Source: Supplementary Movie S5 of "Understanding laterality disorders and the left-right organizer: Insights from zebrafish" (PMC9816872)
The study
A review of human left-right laterality disorders and of what zebrafish embryos teach about the left-right organizer. In zebrafish this organizer is Kupffer's vesicle, a transient ciliated structure that arises from precursors called dorsal forerunner cells (DFCs).

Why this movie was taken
It illustrates the precursor stage, before Kupffer's vesicle exists. A live Tg(sox17:GFP-CAAX) embryo, with no treatment described, expresses membrane-localized GFP in DFCs. The signal is shown with an inverted lookup table, so stronger GFP appears as darker green on a white background; unlabelled surrounding tissue is not visible. Single panel. The embryo was imaged in its chorion from the 60% to the 80% epiboly stage. The printed clock is hours:minutes and runs from 00:00 to 00:59; with about 29 distinct frames, the spacing is roughly 2 min. Scale bar 20 µm. The orientation of the view is not stated for this movie.

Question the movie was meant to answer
What do individual DFCs, and the DFC population as a whole, do during this part of epiboly?

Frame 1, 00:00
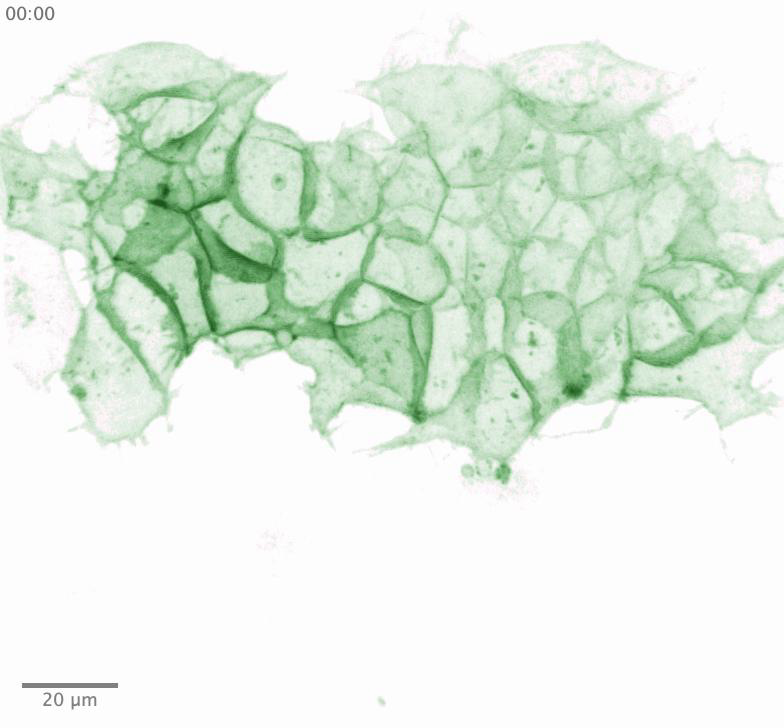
Dorsal forerunner cells (DFCs) are a small population at the dorsal margin of the zebrafish gastrula. Other work shows that they arise from the surface epithelium, do not involute with the mesendoderm, and keep apical attachments to the overlying enveloping layer and yolk syncytial layer. These attachments help tow them vegetally as epiboly spreads the blastoderm over the yolk. Later they gather, polarize and form the ciliated lumen of Kupffer's vesicle, whose directional flow breaks left-right symmetry. That outcome depends on the cells arriving together, so this movie asks how single cells behave while the group travels.

At this point the DFCs already form one broad, coherent sheet-like cluster several cells deep and at least 160 µm wide. The membrane GFP outlines neighbours pressed together along extensive contacts, and signal is strongest where membranes overlap or stand obliquely. The cells vary from polygonal to elongated, and no rosette or lumen is visible. Cells at the free borders extend broad lamellae and fine filopodia, leaving a ragged margin with deep bays. Dense membrane foci where contacts converge near the border facing open space could be apical attachment points, though sox17 membrane label alone cannot show this. That border is probably the vegetal, leading side; movement will test this.

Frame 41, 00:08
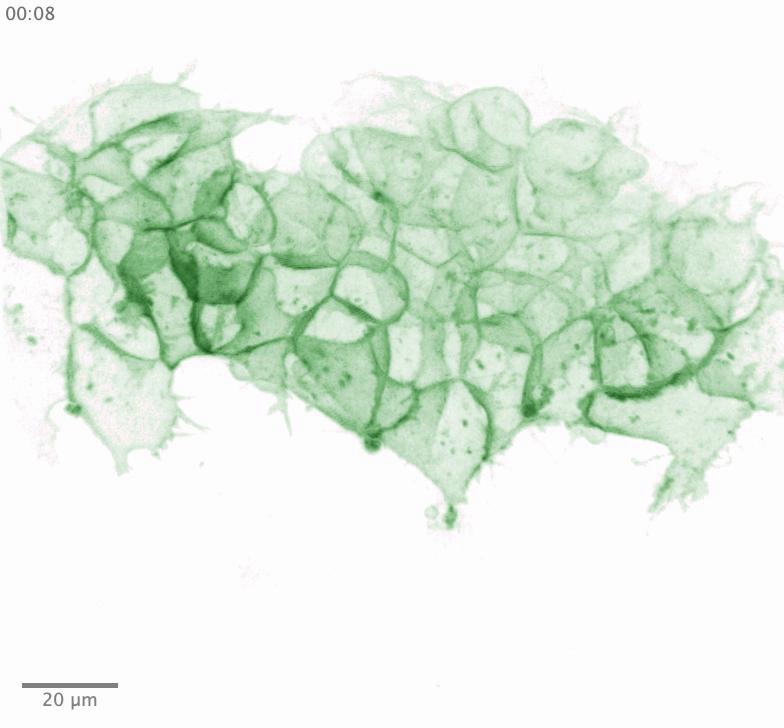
The DFC cluster advances toward the border facing open space while drawing its cells closer together, which supports that border being the vegetal front. Dense membrane foci there move forward about 3-10 µm in 8 min, though embryo drift may add to this. Drift cannot explain the relative changes: central foci also shift sideways toward a nearly stationary flank, narrowing that stretch by roughly a tenth.

The foci persist, and the most advanced cell tapers toward its focus. This shape fits a cell pulled through an apical attachment, but tension is not measured. Meanwhile, DFCs send lamellae and filopodia into the front bays, partly filling the largest and closing smaller gaps, and another front cell extends a fringed protrusion.

At the rear, broad, flat cells shorten. Between 00:06 and 00:08 one elongated cell, about 38 µm long, pinches near its middle into two rounded bodies, each about 16 µm across. One outline becoming two similar bodies this fast suggests cytokinesis; in other work DFCs at these stages round up and divide (PMC10751931). No nuclear marker confirms it here, and blebbing or overlapping neighbours could mimic it. Inside, contacts slide and cells reshape without the sheet breaking apart.

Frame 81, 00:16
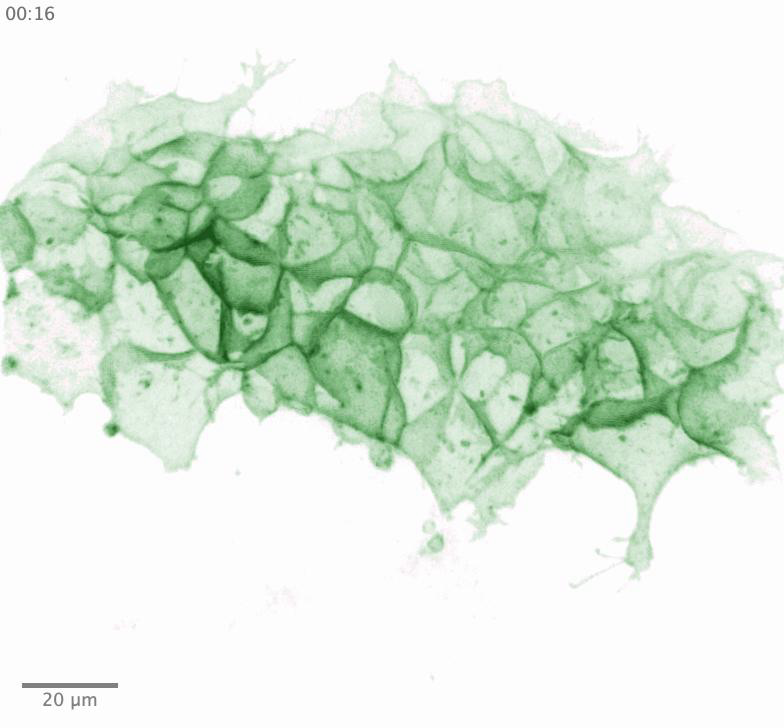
The DFC cluster keeps narrowing while some front cells reach out and others lose their forward link. The most advanced cell held its tapered tip to about 00:14; by 00:16 its focus lies free ahead of a blunter edge that is spreading lamellae. The detached membrane moved forward about 3-6 µm, as expected if it remained on the moving overlying tissue, though shed debris or drift could explain this. The central front focus meanwhile swells into a round membrane body that still touches the edge. Another front cell draws its protrusion into a narrow stalk with a swollen, filopodial tip, reaching roughly 13 µm farther; traction or active extension could produce this shape.

One flank moves about 8 µm sideways toward the centre, and small protrusions fill the bay beside it. Behind it, contacts crowd around a dense node, while many neighbours stay together; this could precede rosette formation, but no lumen is visible. At the rear, the two bodies that pinched apart stay separate, hold dense membrane where they meet, and respread by 00:16. That course favours a completed division over blebbing or protrusion cycling, though overlap still blurs the outlines. Front-to-rear depth does not shrink in this interval.

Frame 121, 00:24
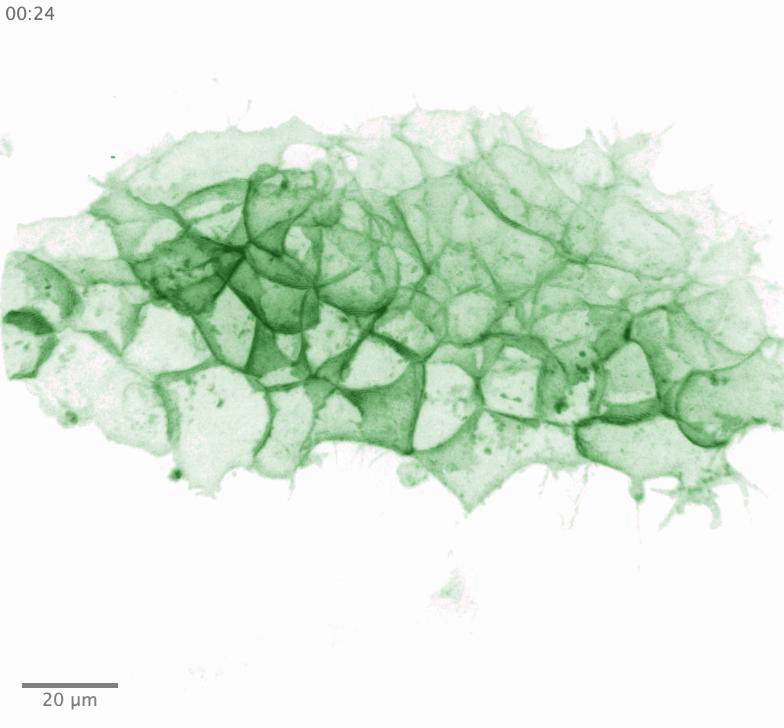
The DFC cluster narrows as one flank converges, while its trailing edge and its uneven front advance by similar amounts. The rear border gains about 4 µm on average and 10 µm in places, and two rear lobes join around a small remaining gap; bay filling moves the front on about as far, so overall depth stays near 70 µm. The converging flank's front focus travels about 13 µm sideways and 10 µm forward, while the opposite side shifts much less. Beside it, the outermost front cell lengthens and is slightly waisted by 00:24, which could be the start of division.

The front cell's stalk holds until 00:22, then withdraws roughly 15 µm by 00:24, leaving a blunt margin with branched protrusions and filopodia. Such abrupt recoil suggests lost anchorage or rapid contraction; tension remains unmeasured. The detached membrane fragment continues about 10 µm forward, matching the still-attached focus and strengthening the idea that both ride on moving neighbouring tissue. Along the front, small cells expand and press together, filling a bay.

Around the dense node, contacts sharpen into a point with wedge-shaped cells radiating from it. This strengthens the case for an early rosette, which in other work forms as apical foci merge, but no lumen is visible.

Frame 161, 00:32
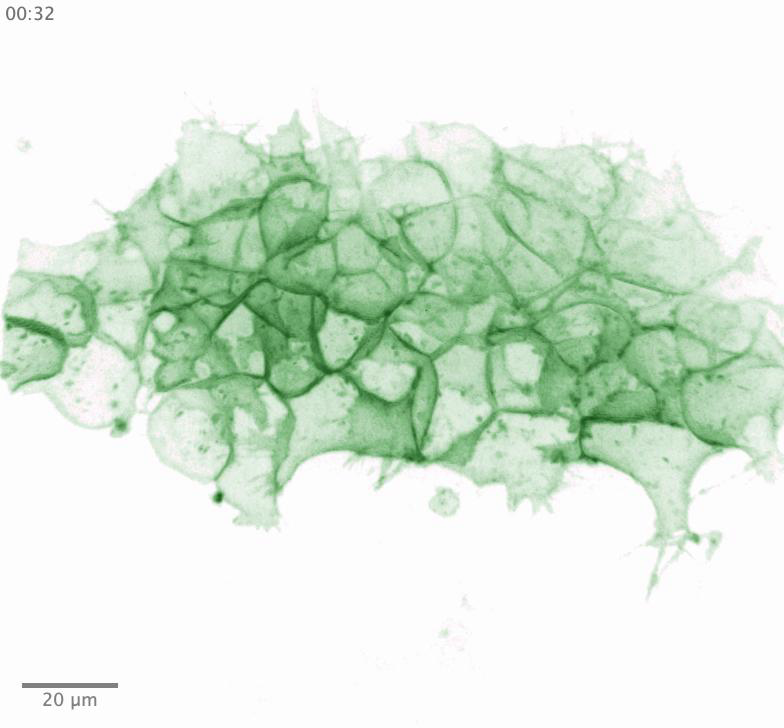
A front cell on the converging flank divides while the DFC cluster keeps narrowing. At 00:24 it is one wide, waisted cell; by 00:26 two rounded cells lie there, each about 16 µm across and together covering nearly the same area, and a notch opens between them. The outer one keeps the dense front focus; the inner one has none of its own. No nuclear marker is present, but the split of one outline into two lasting, equal cells fits cytokinesis. In other work, divisions are one source of DFCs without apical attachments (PMC8460252). The same flank continues inward: its front focus moves about 8 µm sideways and 5 µm forward.

A second forward link is lost. The round body under the central front focus separates by 00:26 and moves about 6 µm forward over the interval, while the central edge gains only 1-2 µm. This fits membrane left on moving tissue.

The front cell that recoiled earlier stretches into a new stalk whose longest branch reaches about 18 µm farther by 00:30, then shortens slightly. Pulling from an anchored tip and active extension both remain possible. Rear cells close their old gap.

The dense node stays sharp to about 00:30, then its contacts separate into longer, offset edges. This weakens my early-rosette reading: the convergence may have been transient during neighbour exchange, or partly overlap between cell layers.

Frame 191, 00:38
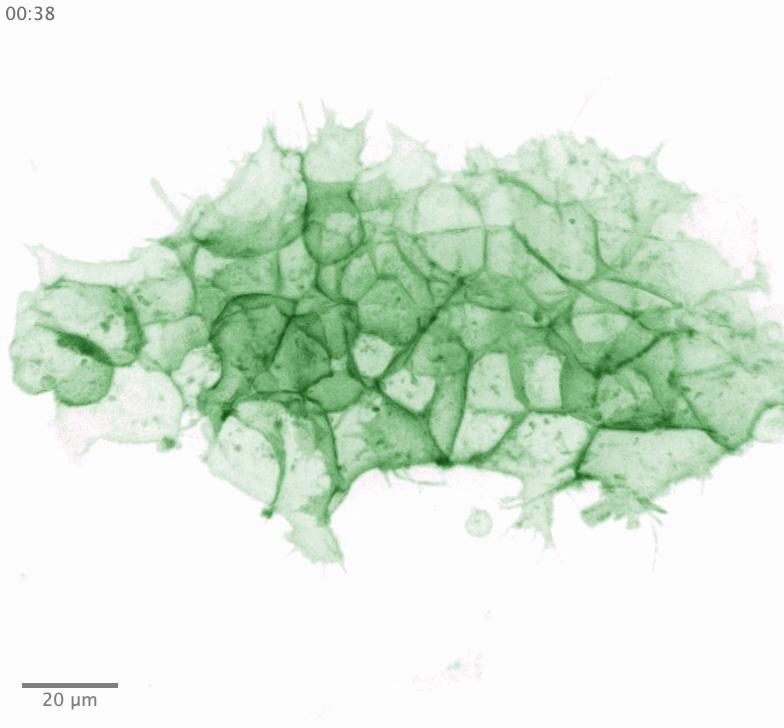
The DFC cluster keeps narrowing, with one flank moving faster than the rest. That flank's front foci travel about 10 µm inward and 3 µm forward, the central focus moves about half as far, and the opposite front corner shows almost no sideways movement. This gradient argues for convergence over simple drift. The flank's outermost cells travel inward with it, so the notch seen earlier has not become a detachment.

The front cell's second stalk keeps its outreach until 00:34, then retracts more than 10 µm by 00:36, leaving a blunt edge with tangled projections. This repeats its earlier recoil and suggests cycles of extension and lost anchorage or contraction. A front cell on the converging flank meanwhile pushes a fringed lobe about 9 µm forward, outpacing the focus beside it.

Inside that flank, small pale gaps close and membranes crowd into a denser patch, probably as cells squeeze together and overlap. Contacts meet at points again, but without a lumen or stable ring this remains weak evidence for a rosette.

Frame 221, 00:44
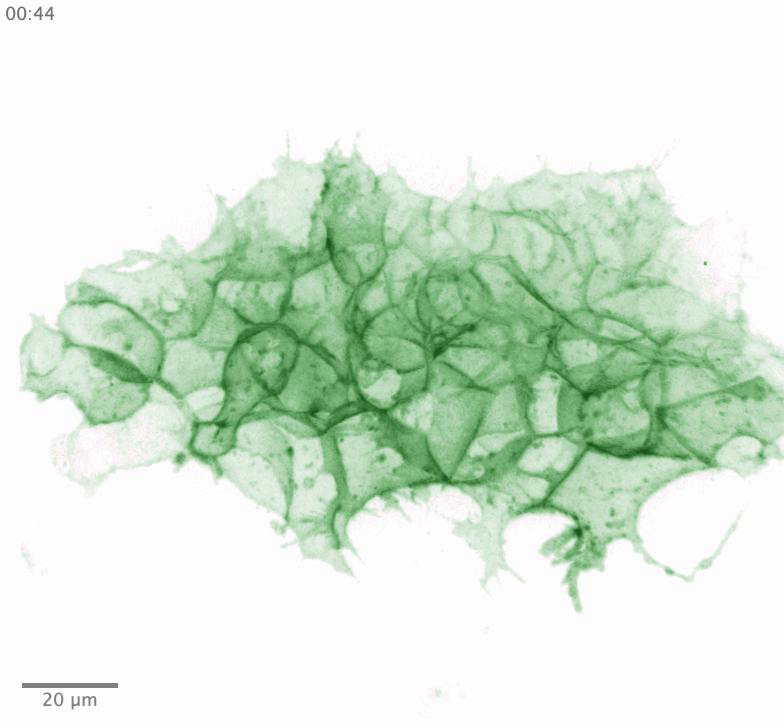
The DFC cluster now moves forward almost as a block. Its rear border and its front each advance about 6-8 µm, so front-to-rear depth hardly changes; the central front focus gains about 4 µm, and the rest of the front gain comes from protrusions and cells spreading into bays. The flank that had been converging fastest moves only 2-3 µm inward.

The front cell that twice recoiled fans out again. By 00:42 it sends a thick arm roughly 20 µm outward; by 00:44 a thin, beaded strand lies in that region, probably a retraction fibre, while a short branched protrusion points forward. This third cycle shows persistent outreach despite unstable extensions. Nearby, a front lobe reaches the round membrane body that the central focus left behind and overlaps it by 00:42; at 00:44 the body cannot be told apart from the lobe. Covering by the lobe, reattachment or engulfment are all possible.

Inside, a long straight seam between cells breaks up, and by 00:44 several contacts radiate from a dense node. This revives the rosette idea at a central site, but overlapping layers could mimic it, and no lumen is visible; persistence will be the test.

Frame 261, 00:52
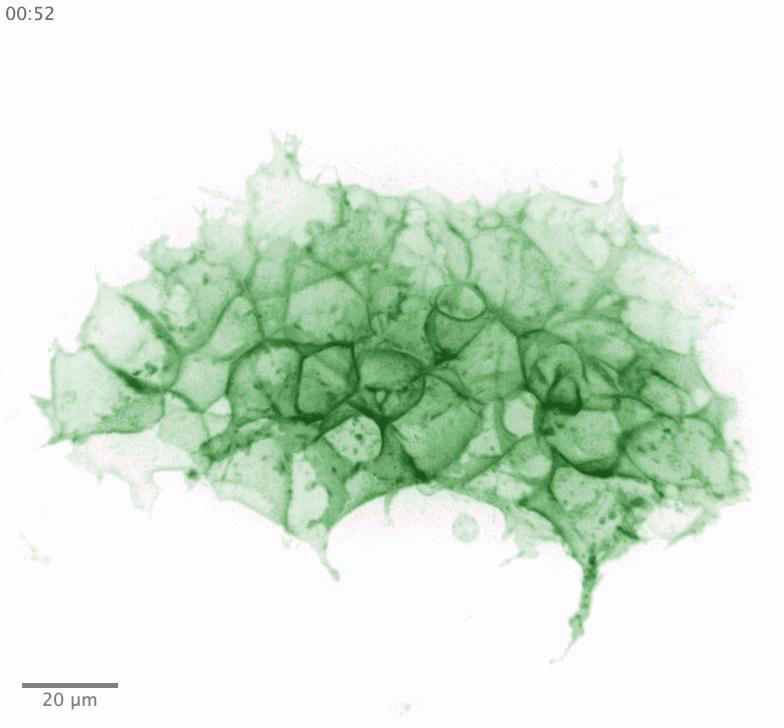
Both flanks of the DFC cluster now draw inward. The flank beyond the stalk-bearing front cell, which extended out of view until about 00:48, pulls in by at least 7 µm; the opposite flank, which led the earlier convergence, moves in by roughly 3-4 µm. The central front focus shifts about 5 µm sideways with little forward travel. Convergence thus dominates again. The bay beside the front cell closes as its strand disappears and a thin lamella spreads there.

The front cell first sends several branches in different directions, then by 00:50 concentrates its outreach in one forward stalk, about 20 µm long by 00:52. Its body tapers toward the stalk, suggesting that one anchorage or protrusion wins out. Nearby, the lobe that had covered the free membrane body withdraws, and by 00:50 a round body of the same size lies at nearly the same place. It is most likely the old body uncovered, so the contact led to neither engulfment nor lasting reattachment, and the front is left as a smooth arc that may be under tension.

The central node lasts until about 00:50, then loses most of its radial pattern. New dense contacts and a curved membrane fold appear elsewhere, favouring shifting contacts and cell overlap over a maturing rosette.

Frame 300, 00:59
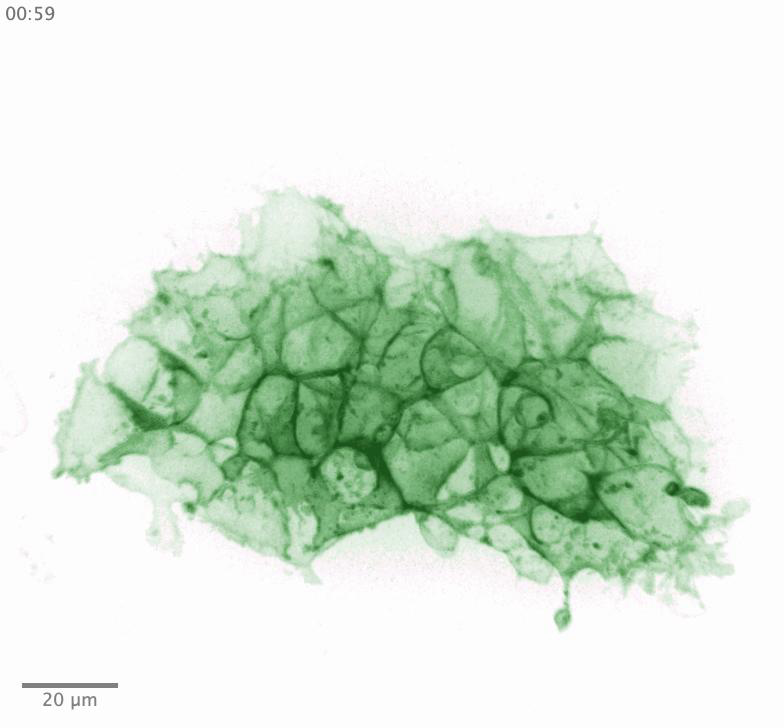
The DFC cluster ends the sequence intact and still advancing, slightly narrower than before. The rear border moves forward about 6-7 µm on average, more where spikes withdraw; the front gains about as much, with the central front focus up about 6 µm, so depth stays near 70 µm while both flanks draw in by a few micrometres at most. No new image separates 00:54 from 00:59, so the order of late events is unknown.

The front cell's third stalk shortens about 8 µm by 00:54 and is a thin thread with a bulbous tip there and at 00:59. This fits partial lost anchorage or retraction with the remaining tether stretched, though tension is unmeasured. Beside it, a pale round swelling about 12 µm across bulges from the front at 00:54 and is gone at 00:59, as a bleb would behave. The free membrane body is still separate at 00:54; by 00:59 a rounded lobe touches the advanced front at that place, so the cluster has probably caught up with it.

Inside, the curved fold resolves into nested rings, the inner one about 7 µm across. Without radially arranged cells, it looks more like a cell overlap, rounded protrusion or engulfed body than a lumen. Over the hour, individual DFCs probe, recoil, reshape and sometimes divide while the population converges and advances together.

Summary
Dorsal forerunner cells (DFCs) travel as one cohesive group. Other work shows that apical attachments to the enveloping layer and yolk syncytial layer tow them vegetally (PMC8460252); this movie labels neither tissue, so vegetal direction and towing are inferred. At 00:00 the DFCs form a broad, ragged sheet more than 160 µm wide. By 00:59 they form a denser cluster about 145 µm wide, a minimum narrowing because cells first lay beyond view. Rear and front borders each advance roughly 25-30 µm, so front-to-rear depth stays near 70 µm: the cluster compacts by narrowing, not by shortening. Convergence is uneven: one flank leads until 00:38, the cluster moves almost as a block to 00:44, and both flanks draw in by 00:52. Cells close bays and gaps, slide along contacts and overlap. Two front foci lose their forward membrane (about 00:16 and 00:26), and one front cell repeatedly extends and withdraws stalks (00:16-00:24, 00:30-00:36, 00:50-00:59). One front cell divides at 00:24-00:26, and a rear cell probably does at 00:06-00:08. No lasting cell departure or convincing lumen is visible.

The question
Individual DFCs extend lamellae, filopodia and stalks, retract them, round up, divide, respread and exchange contacts, while the population advances, converges and stays together. The movie answers this descriptive question clearly: 00:00, 00:32 and 00:59 show narrowing and advance, 00:16, 00:24, 00:36 and 00:52 show the front cell's outreach and recoil, and 00:22-00:28 shows a division. It answers the mechanism only partly. Tapered cells and persistent front foci fit apical towing, and in other work DFCs still travelled vegetally when their Rac-dependent protrusions were blocked (PMC8460252); here, protrusions could also pull or keep neighbours connected. Embryo drift affects absolute distances, though not the relative closing of the flanks. Cell overlap hides internal rearrangements and perhaps further divisions, and one untreated embryo cannot show how typical the behaviour is.

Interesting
First, membrane released from two front foci keeps moving ahead of the cells that lost it: from 00:26 to 00:36 the second body gains about 6 µm while the central edge hardly advances. This could be membrane left on spreading extra-embryonic tissue, and the front cell's repeated stalk recoil could likewise be failing anchorage. I am confident of the movements, but not of the cause. Imaging ZO-1, actin and myosin with labelled enveloping layer, then cutting stalks by laser, could test this.

Second, the flank cell's division leaves the dense front focus with only one of two equal daughters. In other work divisions add DFCs without apical attachments (PMC8460252), so this may show one arising. I am confident of the division, less so that the focus is an attachment. Nuclear and ZO-1 reporters would settle it.

Third, one flank converges faster until about 00:38, and contacts gather into radial nodes (00:24, 00:44-00:50) that disperse within minutes. The flank difference could reflect traction, shape or starting position; a left-right cause is only a guess. The nodes lack the single lasting centre of the rosette in the paper's later-stage movie, so neighbour exchange or overlapping layers seem likelier, with low confidence. Three-dimensional imaging of several oriented embryos with aPKC reporters would test both.

